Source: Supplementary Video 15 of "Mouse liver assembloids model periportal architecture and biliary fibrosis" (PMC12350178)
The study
The authors combine hepatocyte organoids, cholangiocytes (bile duct cells) and portal mesenchymal cells from adult mice into three-dimensional structures called assembloids, grown in Matrigel, and vary the proportion of mesenchyme.

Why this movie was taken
It follows one assembloid made with about ten times the usual number of mesenchymal cells (2,500 instead of 250, with 1,000 cholangiocytes and 10 hepatocyte organoids per well). Green: nuclei of mesenchymal cells (PDGFRa-H2B-GFP). Magenta: cholangiocytes (tdTomato; the on-screen label says membrane tdTomato, the caption says nuclear). White: DNA dye SPY620. Grey: brightfield. Hepatocytes have no fluorescent label of their own. Single panel, maximum-intensity projection from a light-sheet microscope. Imaging begins 2 days after seeding; the printed clock runs from 0 to 98 h. Scale bar 100 µm.

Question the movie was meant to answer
How do the cells, the DNA signal and the overall structure of an assembloid with excess mesenchyme behave over about four days?

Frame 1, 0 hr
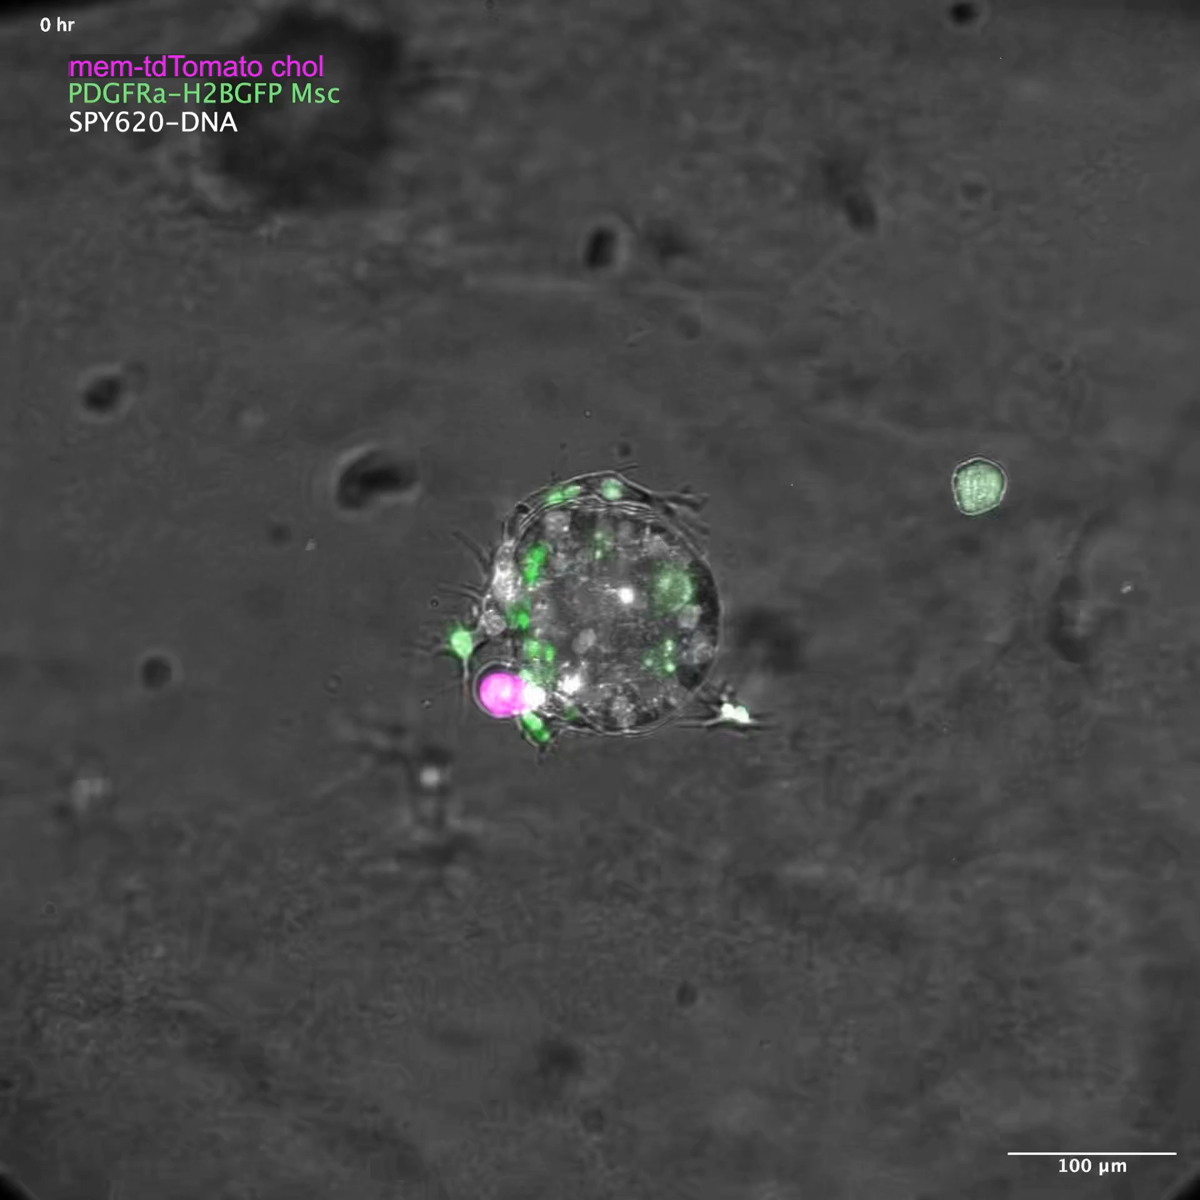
This assembloid rebuilds the liver's portal edge. In the animal, hepatocytes secrete bile into canaliculi that drain into ducts lined by cholangiocytes, and portal mesenchyme ensheathes those ducts, supplying matrix and signals. Earlier co-culture work showed that this mesenchyme promotes cholangiocyte growth through secreted factors yet restrains it through direct contact [PMC8577825], so the cell ratio matters. Expanded, activated mesenchyme is also a feature of biliary fibrosis. Tenfold extra mesenchyme therefore tests whether the epithelium stays intact, grows or fails when stroma is in excess.

Two days after seeding, the hepatocyte organoid is still a compact, smooth-edged sphere about 130 µm across, with many pale, round, unlabelled nuclei that are probably hepatocyte. Mesenchymal cells have already attached: H2B-GFP nuclei lie in a flattened layer along part of its surface, and thin processes reach into the Matrigel, suggesting the cells are spreading and gripping matrix. Their coverage is uneven, and the opposite flank looks largely bare. Cholangiocytes are represented by one rounded tdTomato-positive body, docked beside mesenchymal nuclei and not yet spread into a duct. At about 30 µm it is several times wider than the nuclei beside it, so "the cholangiocyte" of these notes is probably a small cluster. A few intensely DNA-bright spots may be condensed nuclei of dying cells, so some damage may predate filming. Diffuse or speckled GFP-channel signal over the organoid could be autofluorescence, or overlying cells merged by projection.

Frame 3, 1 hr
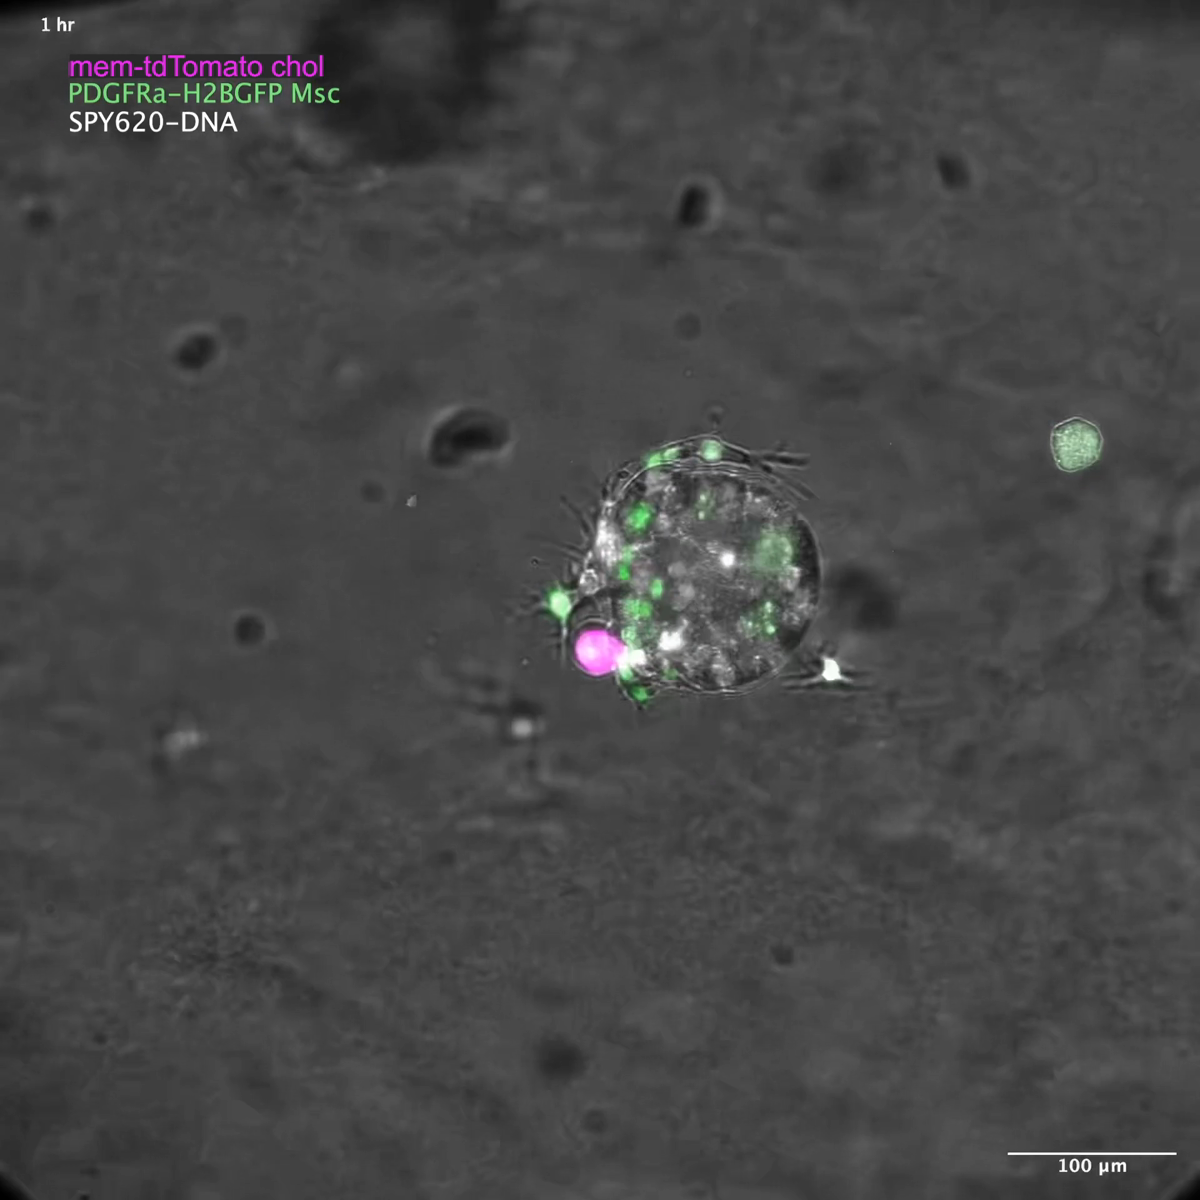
The assembloid holds its architecture over this first hour, while its mesenchymal cells make only small local adjustments. The sphere keeps its diameter, and the cholangiocyte body stays rounded and docked against it. The whole field, including a detached, diffusely GFP-bright body about 30 µm across, shifts together, so this displacement is sample or stage drift rather than migration.

Relative to the organoid, a few H2B-GFP nuclei along the cholangiocyte-bearing flank have changed shape or moved by several micrometres, as expected if mesenchymal cells are crawling or tugging over the epithelium, though a slightly different viewing depth could contribute. On the opposite lower edge, the two-lobed, DNA-bright body of a cell with processes in the Matrigel now looks like one compact mass. Its nucleus may have turned or condensed, but one frame cannot separate these. The DNA-bright spots inside the organoid persist without obvious spread, so there is no sign yet of widespread epithelial death.

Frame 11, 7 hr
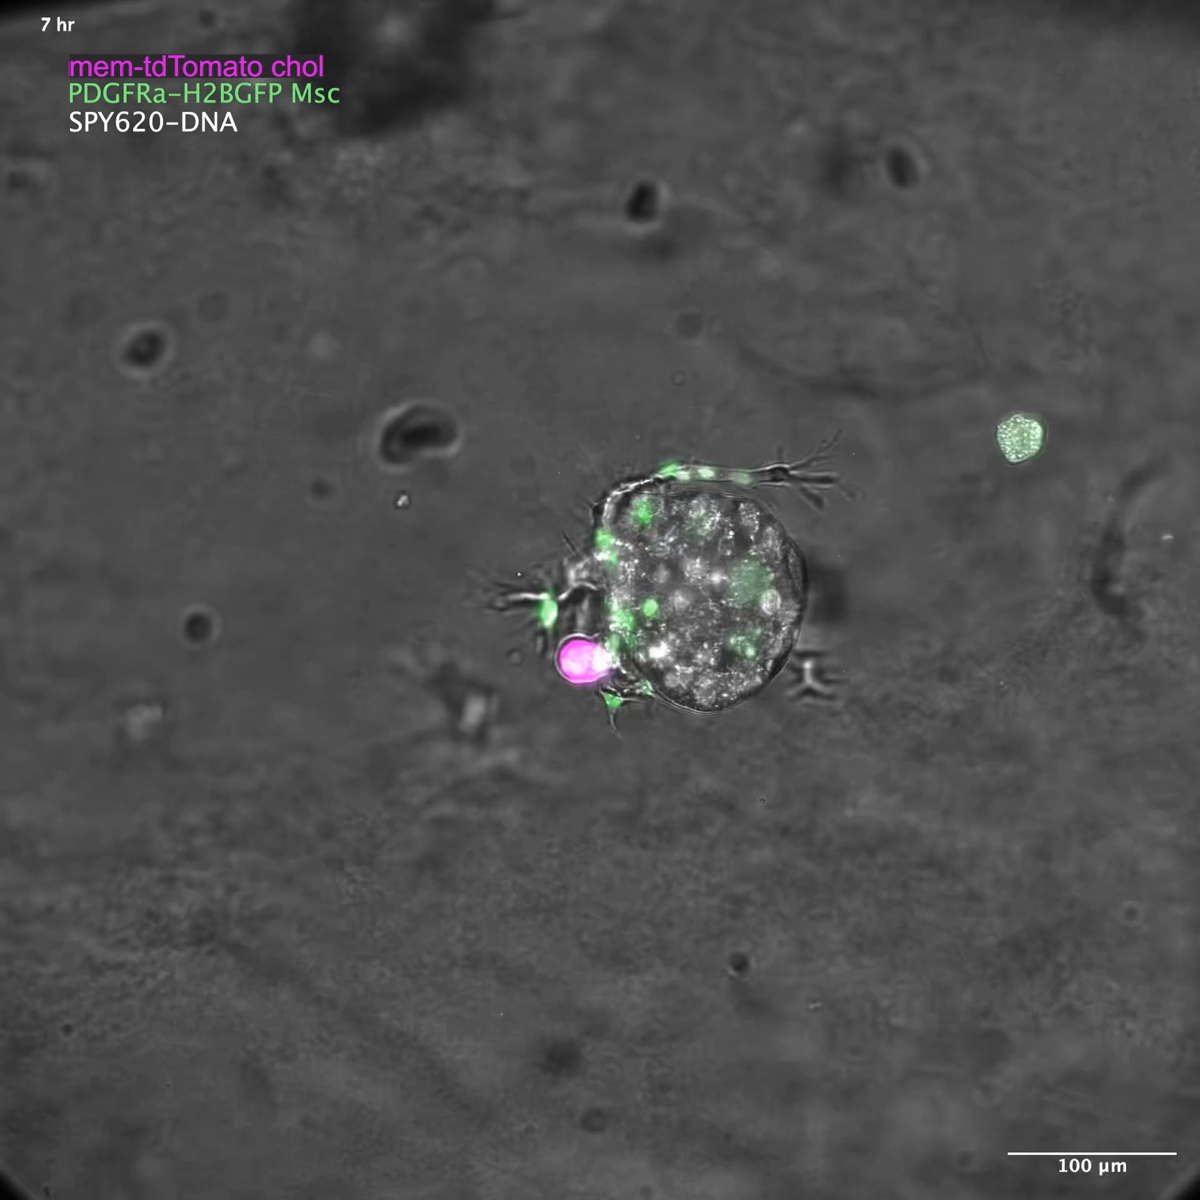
The mesenchymal cells have shifted from coating the organoid to invading the surrounding Matrigel. Along the upper surface, thin separate processes have gathered into one thicker strand that leaves the sphere tangentially and ends in a branched tip, some 30 µm farther out. Several H2B-GFP nuclei now line up along its base, as expected if cells follow a leader, probably through actin-driven protrusion and integrin grip. Beside the cholangiocyte, another GFP-positive cell has sent branched processes outward.

The assembloid has also moved roughly 25 µm relative to surrounding bodies in the gel, partly toward where the strand points. Mesenchymal traction could do this, though uneven gel movement could too.

The unlabelled cell at the opposite lower edge kept its branched processes but lost its DNA-bright body by 6 h; death or a change in viewing depth could explain this. The organoid keeps its size, and the cholangiocyte remains rounded, so neither epithelium has visibly remodelled.

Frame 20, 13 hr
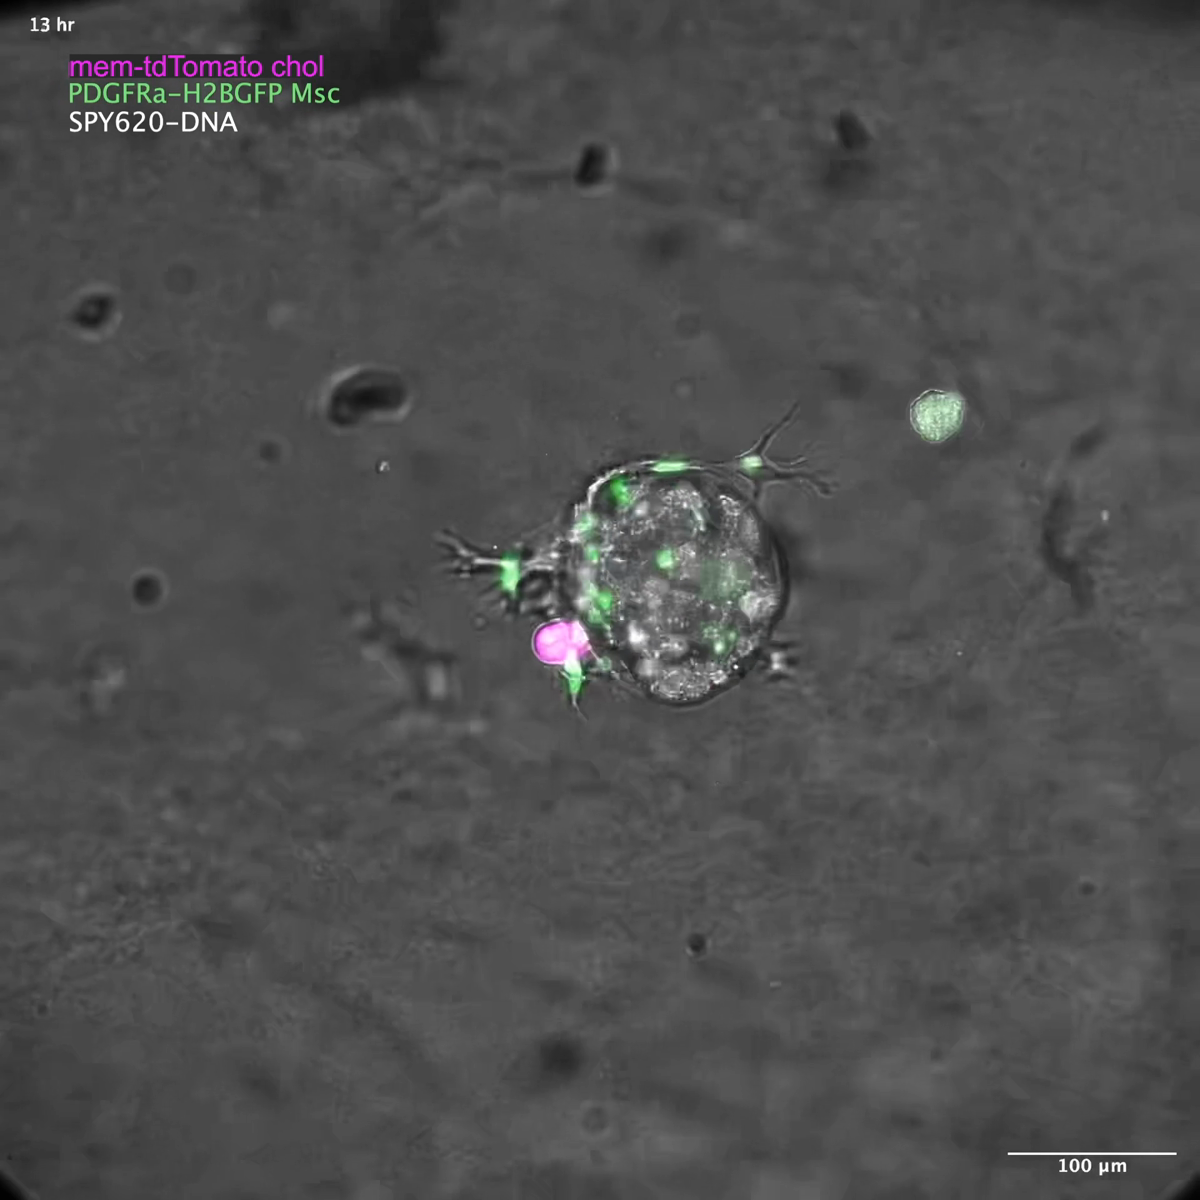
Mesenchymal cells are moving their bodies into the protrusion built earlier, and two nuclei now share its fork. A dim H2B-GFP nucleus jumped about 20 µm to the base of the fork by 8 h; a brighter one waited behind until 10 h, then slid about 17 µm within an hour to join it by 11 h, leaving a thin link to the elongated nuclei behind. The strand is therefore better read as a chain of cells, with a follower catching up its leader. The fork spread and turned outward but barely advanced, so the front cells are probably probing and gripping matrix while actomyosin pulls their nuclei forward.

The mesenchymal cell beside the cholangiocyte extended roughly 10 µm farther into the gel, while another drew close beneath the cholangiocyte, which looks slightly more lobed but has not spread. The branched cell on the opposite flank has lost its visible arms, through retraction or turning out of view.

The organoid and the detached body ahead of the fork converged by about 25 µm. Mesenchymal traction on the gel could explain this, although independent drift remains possible. The organoid's size is unchanged, and its DNA-bright spots have not multiplied.

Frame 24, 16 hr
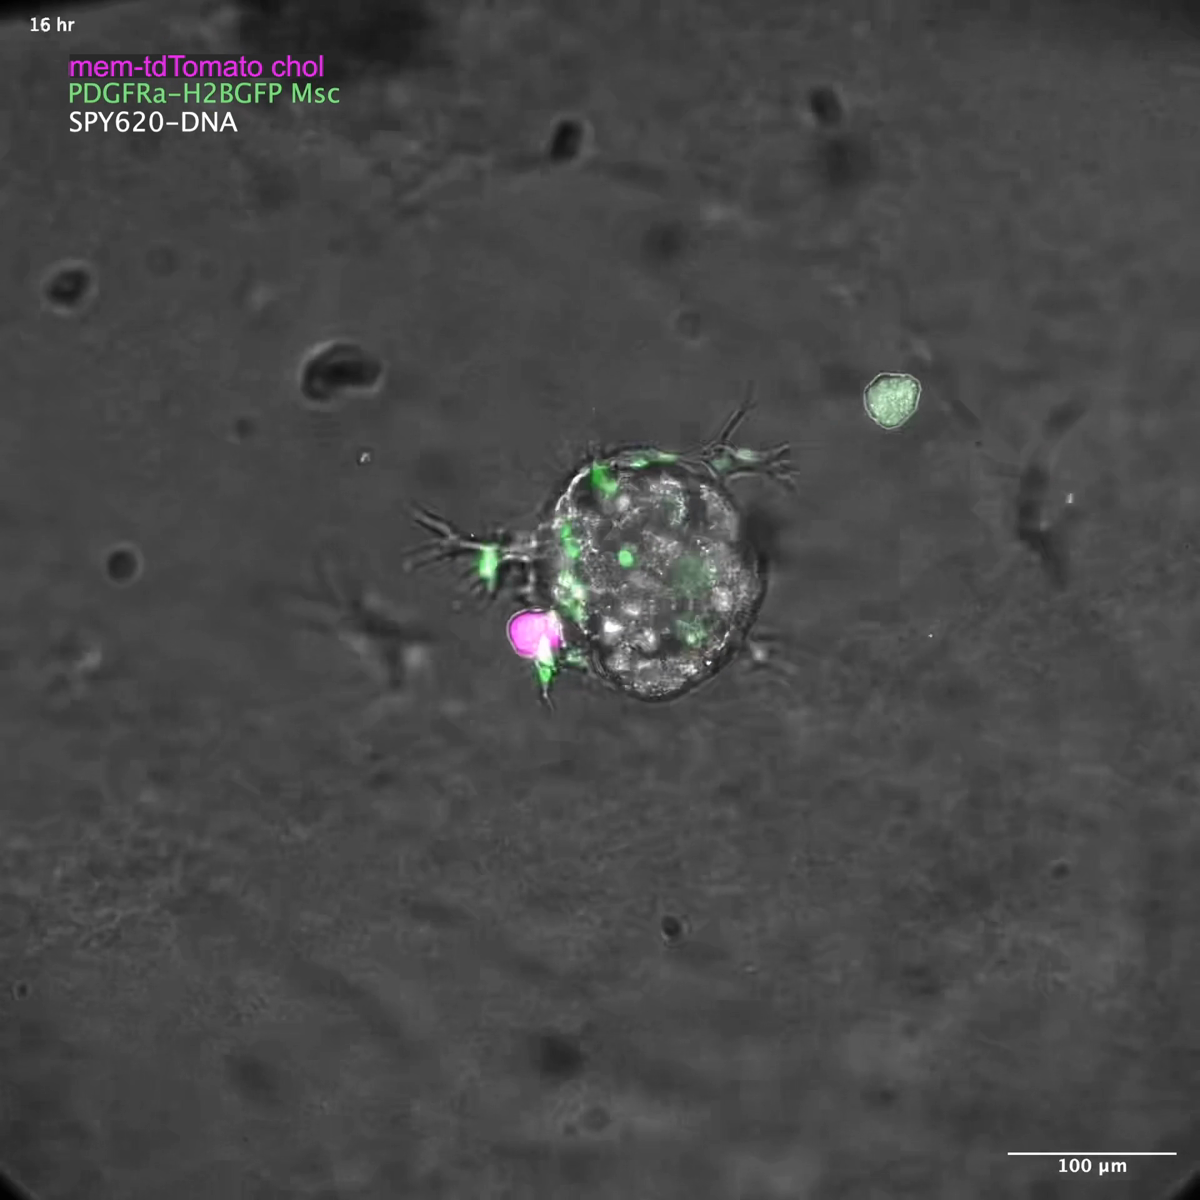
One of the two mesenchymal nuclei in the fork has pulled ahead of the other, so the chain is lengthening at its tip. The nuclei overlapped at 13 h. By 14 to 15 h one had become compact and intensely DNA-bright, while the dimmer one stayed visible just beneath it. By 16 h the bright nucleus has paled and stretched and lies farther out toward the outer arms, about 15 µm from the dim one, which remains at the base. Compact, bright chromatin could be early mitosis, but the strand shows no extra nucleus afterwards, and both members of the pair were there beforehand. Migration therefore explains the pair without division; passage through a narrow part of the process, or a changed depth, could have made the nucleus look compact. The fork's arms persist, the outer ones slightly shortened, so the cells kept hold of the matrix.

The mesenchymal cell beside the cholangiocyte spread its branches slightly. The cholangiocyte is rounded again, so its lobed look at 13 h was not lasting remodelling.

The detached body came about 10 µm closer to the organoid, while the more distant bodies barely moved along that direction relative to it. That favours local traction or independent drift of the detached body over organoid-wide movement. The organoid's size is unchanged.

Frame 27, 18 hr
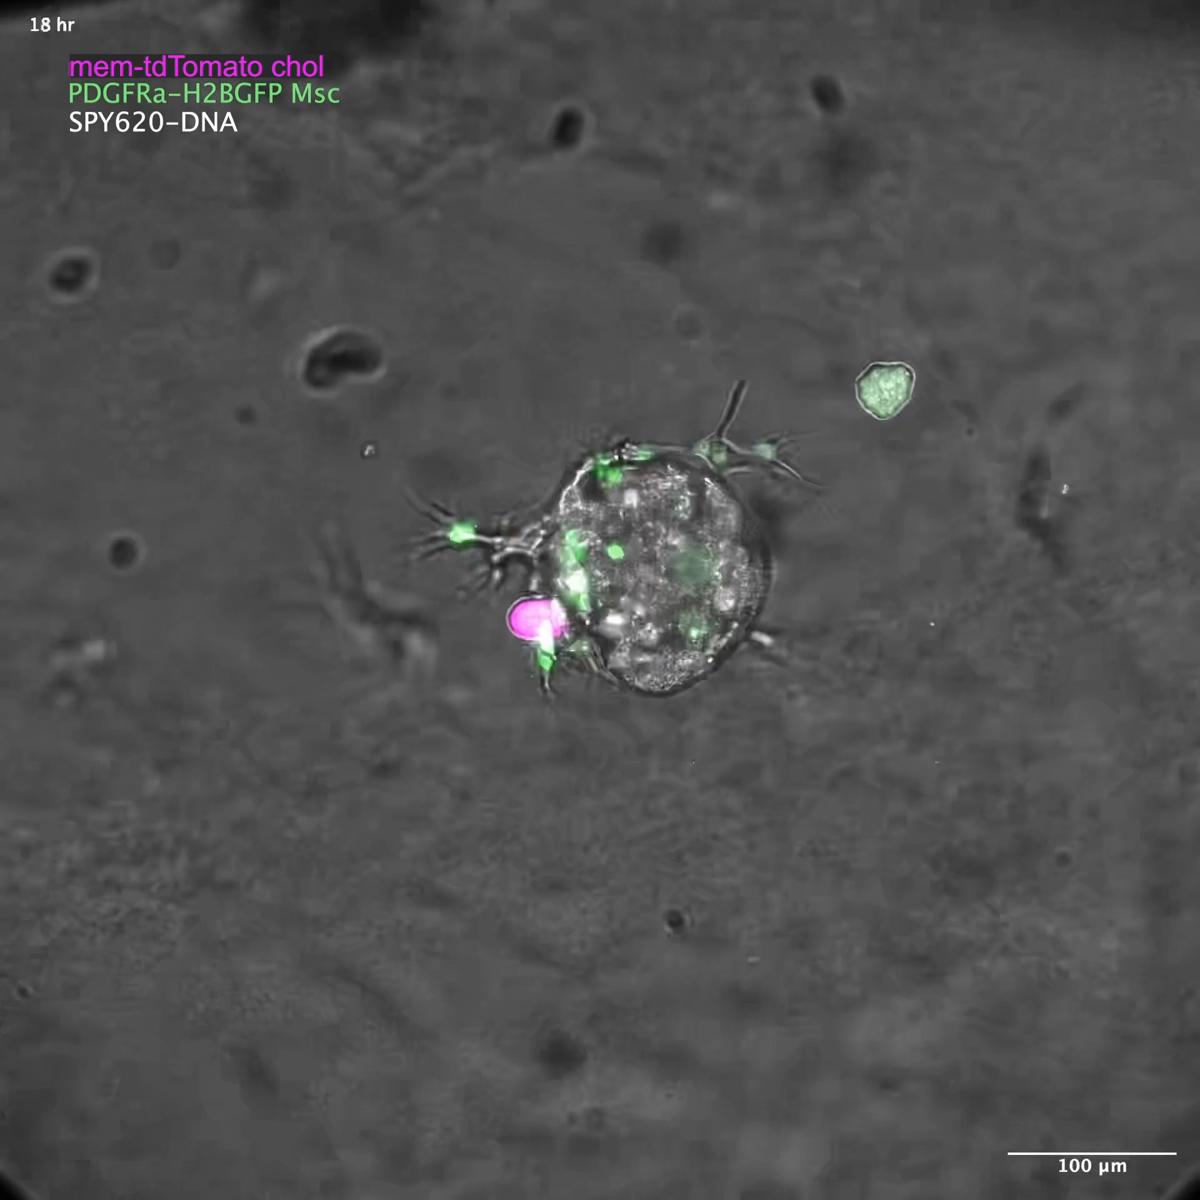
The mesenchymal chain keeps advancing nucleus by nucleus: the leader moves on and a follower closes up behind it. The outer H2B-GFP nucleus drew steadily away from the dim one at the base of the fork, from roughly 18 to 30 µm, toward the origin of the outer arms. By 17 h a third nucleus lies beside the dim one, and one of the trailing pair on the strand is no longer where it was, so it has most likely slid forward by nearly 20 µm. A division could also supply an extra nucleus, but the total along the strand has not visibly risen. Cells entering along a track opened by a leader would produce this sequence, so invasion here needs migration and not necessarily proliferation.

Beside the cholangiocyte, the mesenchymal cell repeats the leader's earlier behaviour: its nucleus barely shifted at first, then moved almost 20 µm outward in the last hour while the process tips stayed in place. Anchored arms and actomyosin pulling probably drive this, leaving a branched trailing strand linked to the organoid. Invasion therefore proceeds from two sides.

The cholangiocyte remains docked and unspread, and the hepatocyte organoid keeps its size and outline.

